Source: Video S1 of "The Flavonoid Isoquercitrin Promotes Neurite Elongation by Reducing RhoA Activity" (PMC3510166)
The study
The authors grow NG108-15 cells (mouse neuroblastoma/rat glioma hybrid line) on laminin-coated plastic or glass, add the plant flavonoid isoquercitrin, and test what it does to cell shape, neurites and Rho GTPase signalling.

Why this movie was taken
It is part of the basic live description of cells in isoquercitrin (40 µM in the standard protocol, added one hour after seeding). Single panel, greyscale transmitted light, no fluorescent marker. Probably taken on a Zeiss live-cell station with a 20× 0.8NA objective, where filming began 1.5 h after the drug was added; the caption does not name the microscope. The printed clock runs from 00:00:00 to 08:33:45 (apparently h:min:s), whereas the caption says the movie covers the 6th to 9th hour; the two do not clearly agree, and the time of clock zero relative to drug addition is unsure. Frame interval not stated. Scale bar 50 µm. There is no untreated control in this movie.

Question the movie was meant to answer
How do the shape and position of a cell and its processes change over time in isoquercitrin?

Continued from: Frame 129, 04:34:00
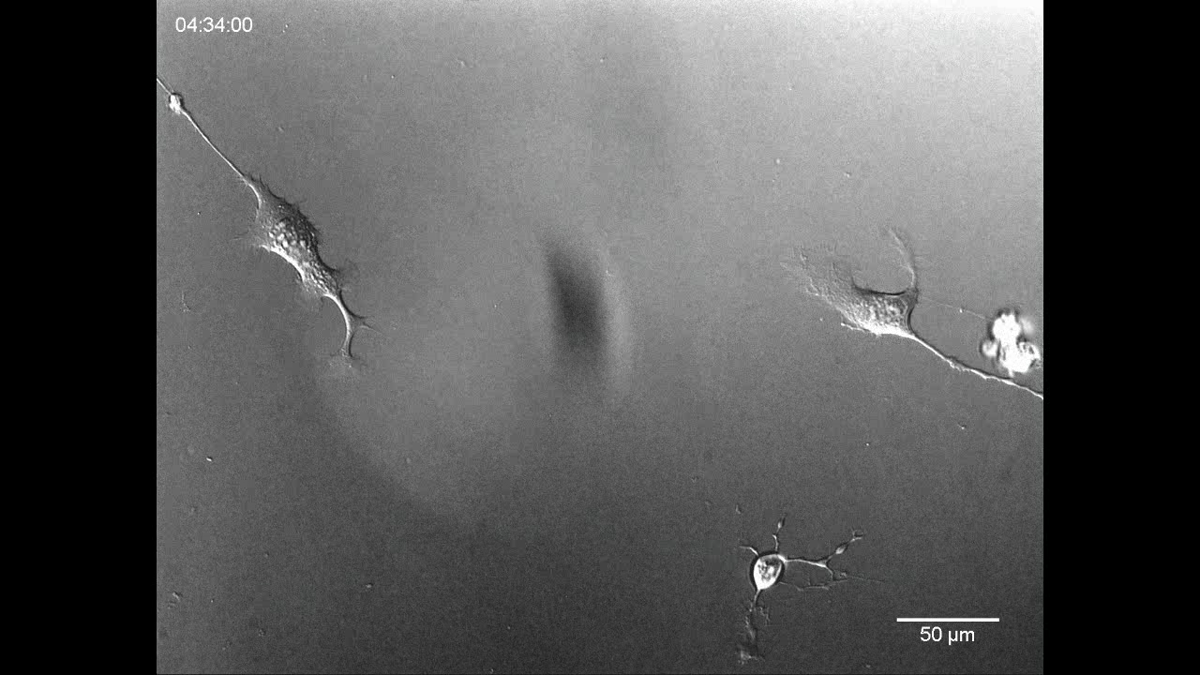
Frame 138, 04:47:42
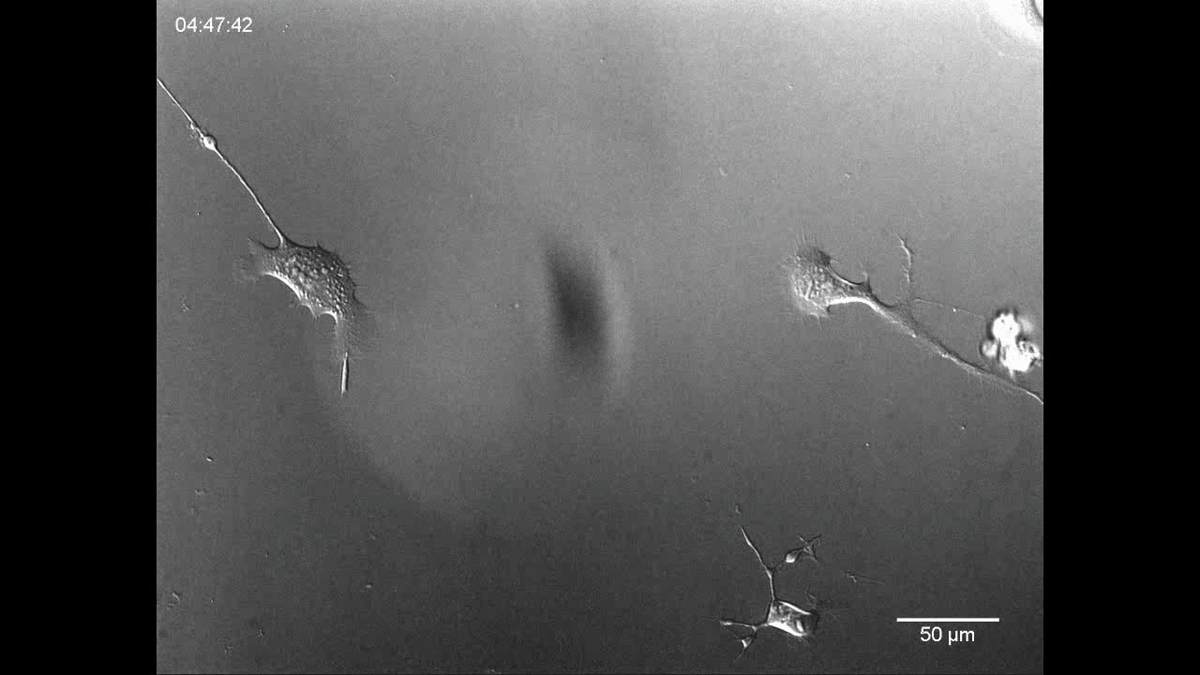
The cells are using anchored processes both as tracks to move along and as tethers to stretch. The right-hand soma flows about 28 µm into its left lamella while the outer edge hardly advances, so the cell body is catching up with a front laid down earlier. Its upper process and the thread to the clump stay put and become side branches of the lengthening tail, where a thin fringed sheet spreads again.

The lower-right soma flattens and moves about 25 µm. Its lower process, faint before, sharpens again with its tip nearly in place at 04:40:51, so it had not failed, then becomes a short fork as the soma closes on it. A short upper process gains about 10 µm at its tip, then is towed to nearly 40 µm as the soma leaves. The right process retracts about 20 µm, its material gathering into beads. The detached strand beyond it does not move, probably membrane still stuck to laminin.

The newcomer reverses again, advancing about 23 µm. Its front process gains roughly 15 µm by 04:40:51, then holds while lamella spreads toward it. The tail's knob keeps pace with the soma, yet the thread beyond persists, suggesting a sliding swelling rather than the tail's anchor.

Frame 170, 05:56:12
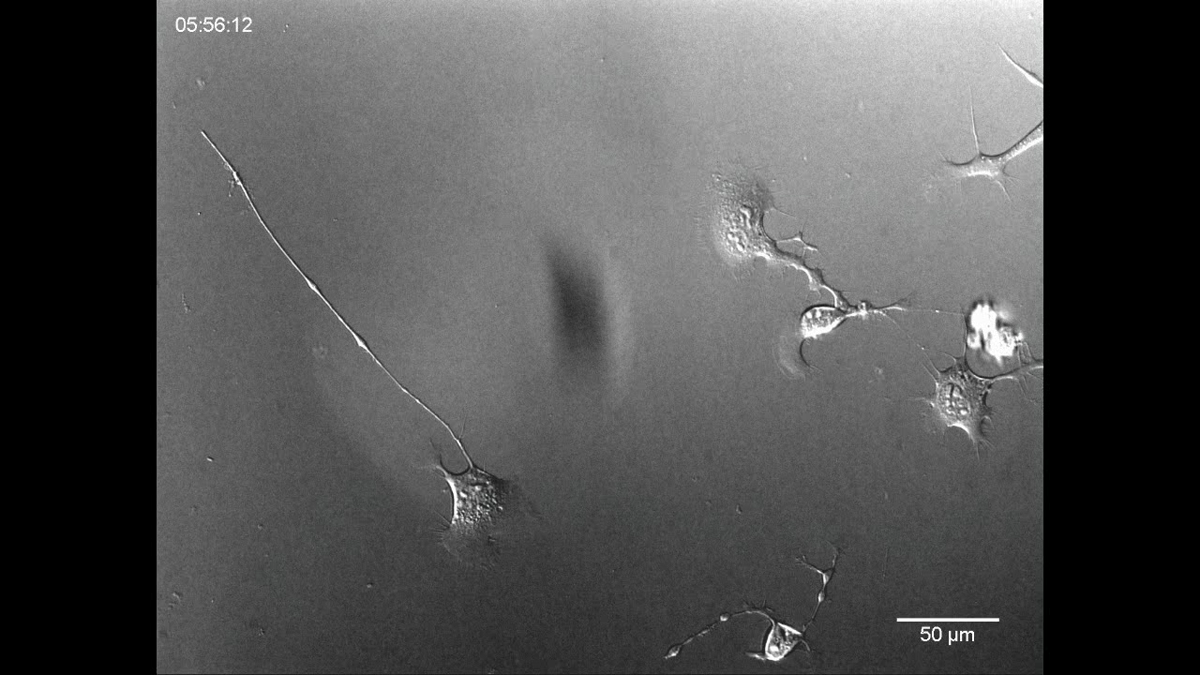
Towing now builds the longest process so far. The newcomer's soma advances roughly 135 µm in 68 min behind a fringed lamella, straightening its bent tail to about 210 µm. The tail's tip, in view by 05:01:24, slips only about 25 µm toward the soma, confirming an anchor beyond the knob.

A neighbour can also pull. A crescent-shaped cell, possibly the earlier crescent cell, enters beside the lower-right cell, touches it by 05:21:57 and leaves at about 5 µm/min, stretching a beaded link to about 30 µm. The link has broken by 05:35:39, with beads left on one stump and a lump on the other, and a branched process remains on the lower-right cell. That cell's opposite process later lengthens as its soma moves away from a fixed tip.

The right-hand cell moves forward as its long tail finally releases, thickens, crumples and shortens, probably by elastic recoil and myosin contraction. The tail end is already crumpled at 05:28:48; a spiny cell arrives beside the clump by 05:35:39, so contact is not clearly the cause. The crescent-shaped cell probably ends up against the remaining tail.

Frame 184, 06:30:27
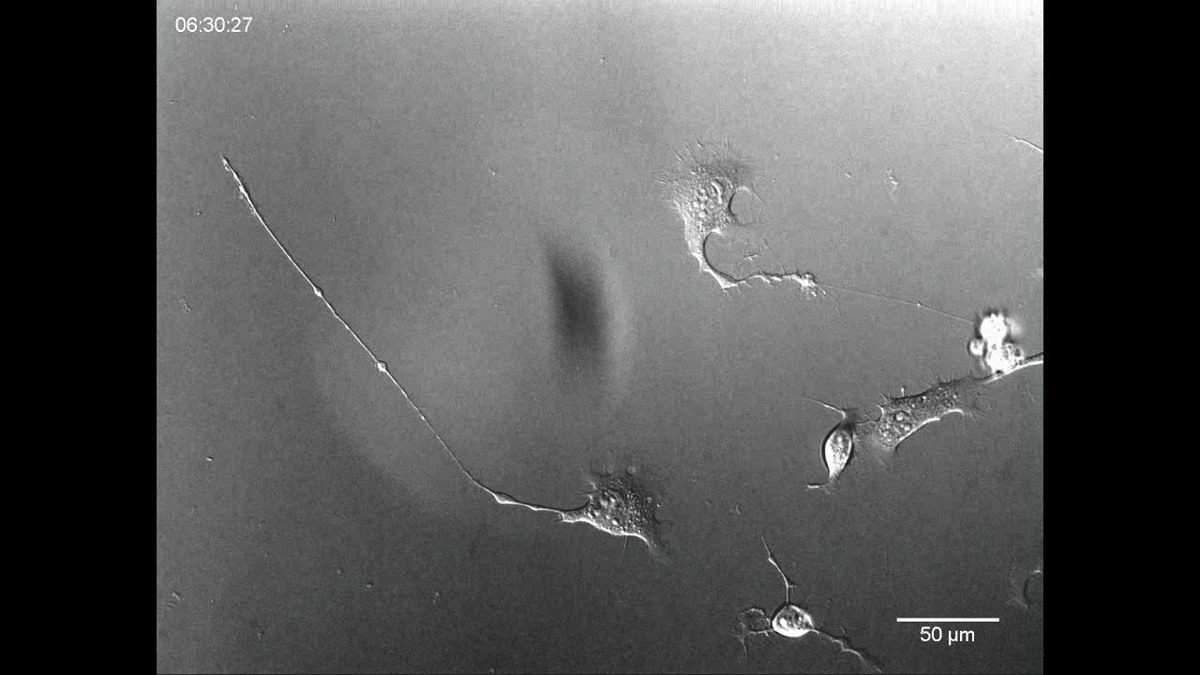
The cells remodel their processes by releasing one adhesion and holding another. The newcomer turns, its soma travelling about 70 µm. Its tail now bends where the old base stood, so the shaft has probably adhered there: the older segment stays straight while the soma tows out a new one, bringing the tail to nearly 250 µm. A rear corner is first drawn into a roughly 50 µm side arm, which withdraws by 06:30:27.

The crescent cell pulls away from the right-hand cell's tail, stretches a 60 µm process, then loses it by 06:09:54. It makes a U-turn at about 4–6 µm/min and reaches the spiny cell. The right-hand cell's tail tip slips back about 18 µm, then holds from 06:16:45 as the soma advances, so release was followed by re-anchoring.

The lower-right cell replaces both its long processes. After 06:23:36, a new one reaches about 30 µm with the soma nearly still, favouring fast tip-driven growth. The spiny cell's link toward the clump disappears, then a broad body extension replaces it.

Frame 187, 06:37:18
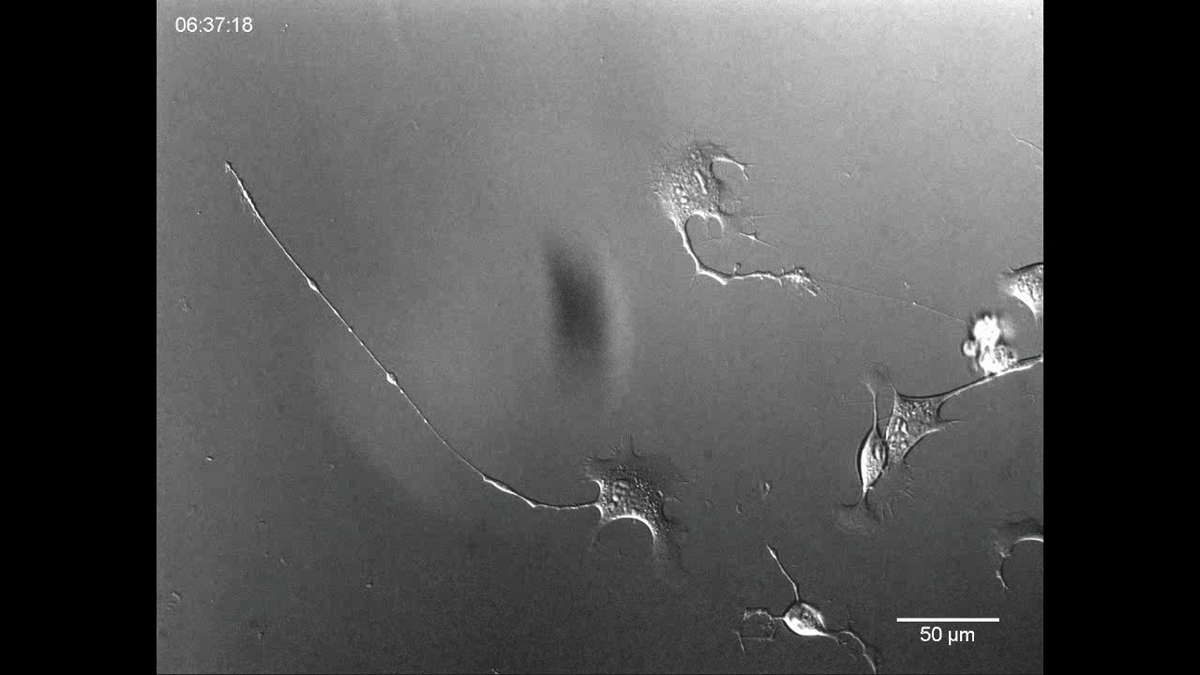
The spiny cell makes a process by neither towing nor tip growth: its cytoplasm drains out of the broad extension while its nuclear region barely moves. The soma becomes compact and triangular, leaving a thin strand about 30 µm long between it and the clump; the strand still continues out of view. Contractile cortex probably squeezes cytoplasm inward while adhesions and microtubules hold the strand.

The crescent cell moves about 17 µm and lies alongside it as a spindle. Its two thin ends now carry fan-like tips, probably actin-rich lamellae gripping laminin, so its single front may have given way to two.

The right-hand soma advances roughly 10 µm with its tail tip holding, and a concave margin becomes a side process. The newcomer's underside draws into an arc between adhesions. Two swellings on its tail move a few micrometres in opposite directions, supporting sliding material rather than fixed anchors. The lower-right cell's new upper process persists. Two more cells, of uncertain identity, enter at the right.

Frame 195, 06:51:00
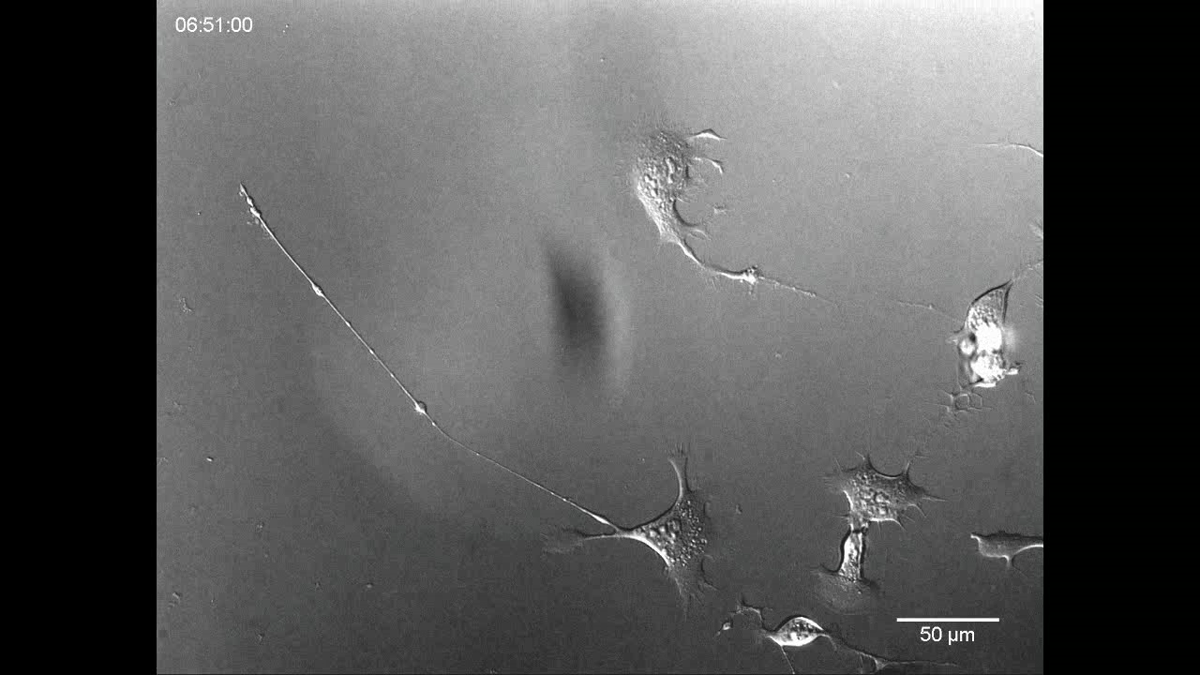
The cells resolve front–rear conflicts by letting rear adhesions fail. By 06:44:09 the spiny cell's strand past the clump has broken up; its soma moves about 40 µm away and becomes stellate, leaving net-like retraction fibres that are probably still bound to laminin. I overestimated how firmly that strand was held.

Beside it, the former crescent cell first stretches its upper process to nearly 40 µm, its fan shrinking to a club. By 06:51:00 that process is gone, and the cell has moved some 36 µm in 7 min behind the opposite fan, still touching the spiny cell. Its two-front state was thus brief.

The newcomer's tail frees its bend and straightens. Its tip slips about 14 µm while the soma advances about 30 µm, so lost slack keeps it near 250 µm. A basal side process also reaches new ground rearward, favouring tip growth.

The right-hand cell's thick tail end withdraws, leaving a beaded strand. The lower-right cell loses its new upper process. One entrant settles against the clump.

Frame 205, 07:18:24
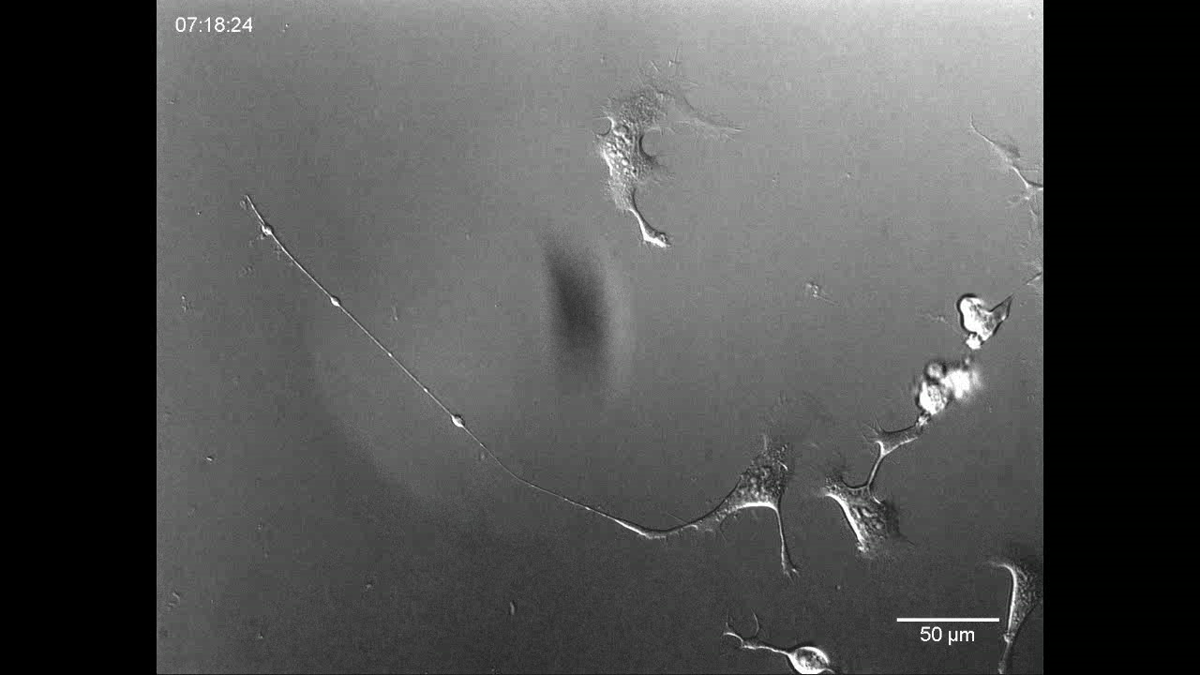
The cells keep exchanging old anchors for new ones, with contacts redirecting the tension. The former crescent cell crawls off the spiny cell toward the lower-right cell, stretching a straight link of about 40 µm by 06:57:51; the link is gone by 07:04:42. The spiny cell then extends back along its retraction fibres, and by 07:18:24 a fringed process joins it to the clump. The clump has moved about 28 µm toward it, mostly before that process formed, so the fibres I called left behind probably carried tension. The entrant on the clump rounds up and separates.

The newcomer's soma moves about 55 µm. Its rearward side process holds its tip until 07:04:42, then is lost. The tail tip slips only about 8 µm while swellings slide toward the soma, so towing brings the tail to nearly 300 µm.

The right-hand cell spreads a lamella at its front as its tail knob withdraws steadily, about 45 µm, leaving fragments probably still adhering to laminin.

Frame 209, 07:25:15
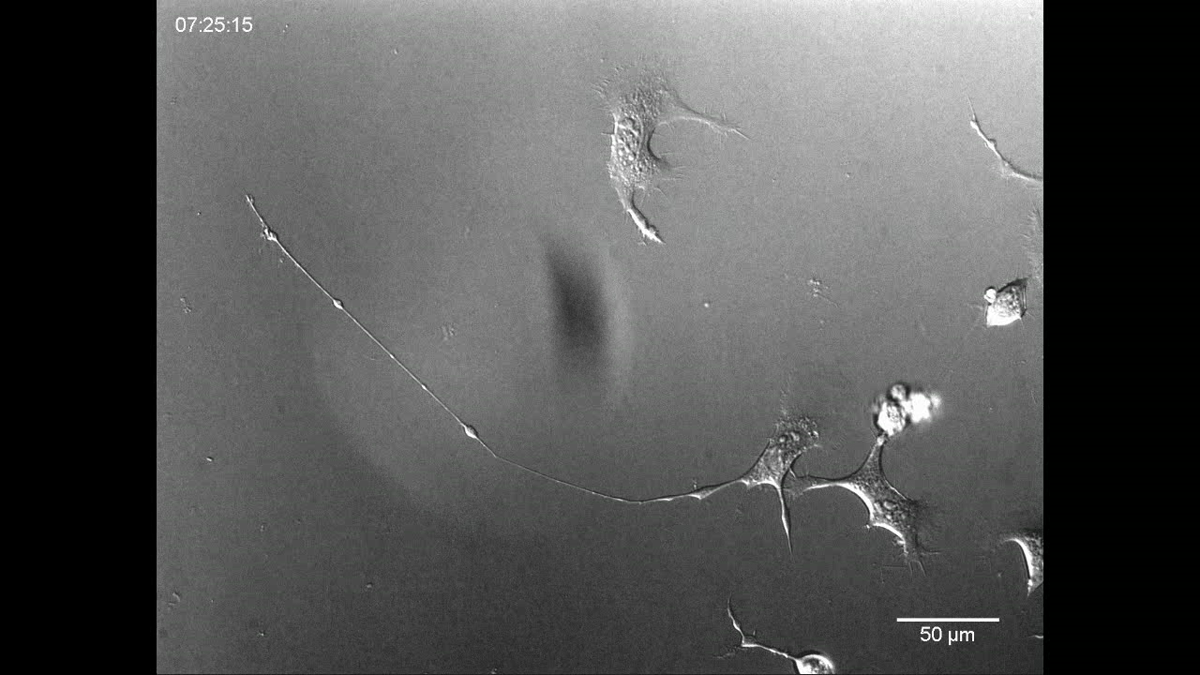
The spiny cell now acts at two ends, probably reeling in the clump by contraction on one side and growing a new arm by tip protrusion on the other. Its bent process straightens and thickens as the segment beyond the elbow disappears, and the clump shifts about 20 µm to where the elbow had been. The entrant meanwhile moves away from the clump and flattens into an angular shape with fine fibres, so its rounding was reversible, and their parting may have freed the clump to move. The spiny cell's opposite corner becomes a thin process reaching some 18 µm farther, to the newcomer's edge, while its own body shifts the other way.

The newcomer's soma compacts and moves about 15–20 µm. Its front-side process loses its fan and retracts about 11 µm, and the tail's base swings sideways and thins while the far tip holds, as expected if lateral adhesions yield under tension. The right-hand cell's upper lamella narrows into a process as its tail tip nearly holds.

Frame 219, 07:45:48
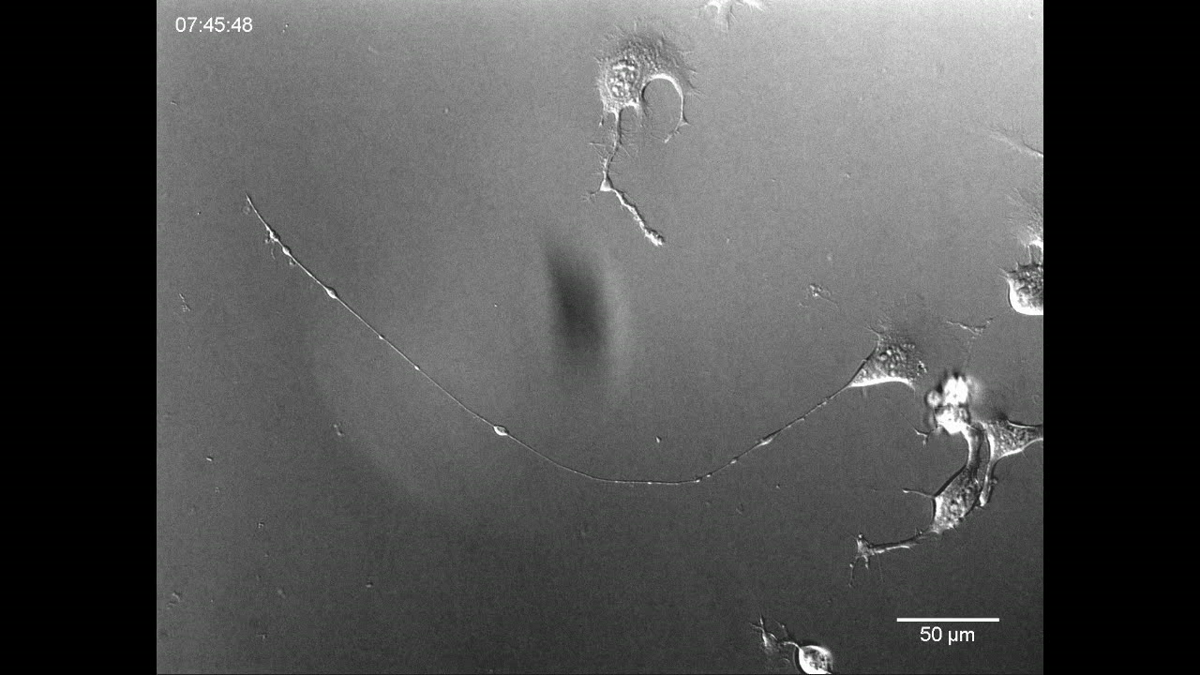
Tension between anchored tips and moving somata continues to set process length. The newcomer's soma travels about 65 µm in 20 min while its far tip holds, so towing brings the tail to roughly 360 µm. Its curved shaft slides sideways by almost 10 µm and its largest swelling moves about 15 µm somaward, so mid-shaft grip yields; but the shaft is not pulled straight, so some lateral adhesion probably remains. The front-side process retracts, leaving a spindle and then a triangular cell.

The spiny cell's arm meets that retracting process by 07:32:06. By 07:38:57 it has let go, its tip about 40 µm away; the tip then spreads and nearly holds, probably by re-adhering. The link to the clump first thins without moving it. The clump then shifts about 22 µm sideways and toward the cell, but swings away by 07:45:48, so my reeling-in account was too one-way. A cell arriving from the right, now touching them, may also pull.

The right-hand soma advances about 35 µm from a fixed rear tip, towing out a kinked 70 µm tail. The lower-right cell's process shortens by nearly half.

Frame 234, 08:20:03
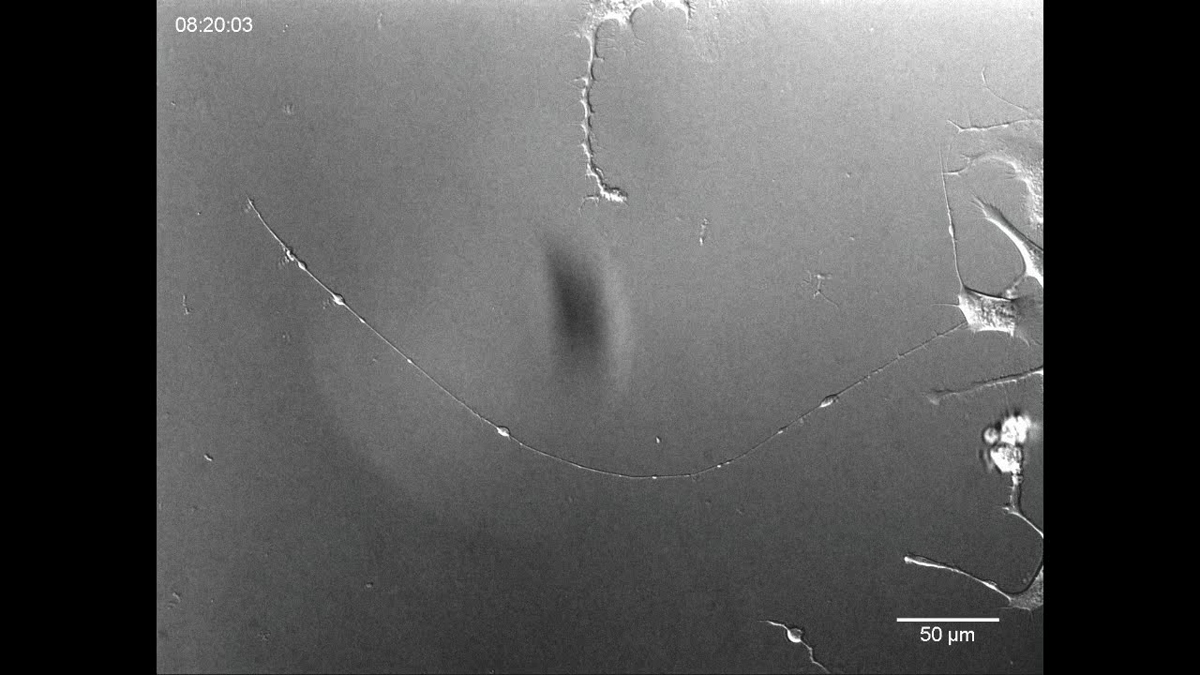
The newcomer stretches the proximal part of its tail while the distal half stays in place. Its soma advances about 60 µm by 08:06:21, the far tip still anchored, and about 420 µm of tail is in view by 08:20:03. Beads along the shaft move somaward by about 34, 27 and 12 µm in order of distance from the soma; one about 250 µm from the tip does not move, and those beyond it creep toward the tip. The proximal third is thus stretching along its length, not just gaining material beside the soma, and a held curve under tension needs lateral grip.

The newcomer overlaps a neighbour at 08:06:21, and by 08:13:12 the two have probably crossed. The soma now over the tail lies under a hair-thin process of about 70 µm, where the neighbour's tapered end had stood, so that process is probably the neighbour's towed tail. The other soma lies farther along the newcomer's course, with a short link in line with the long tail. One missing sample leaves the reverse identity possible.

The right-hand cell's kink holds as its soma leaves, roughly doubling the barbed inner segment, while the outer tip withdraws about 25 µm: towing and retraction in one process.

The spiny cell's arm is towed straight to about 70 µm, then its tip slips. The clump follows that cell, still linked. The lower-right soma leaves view, leaving a thin process with one swelling.

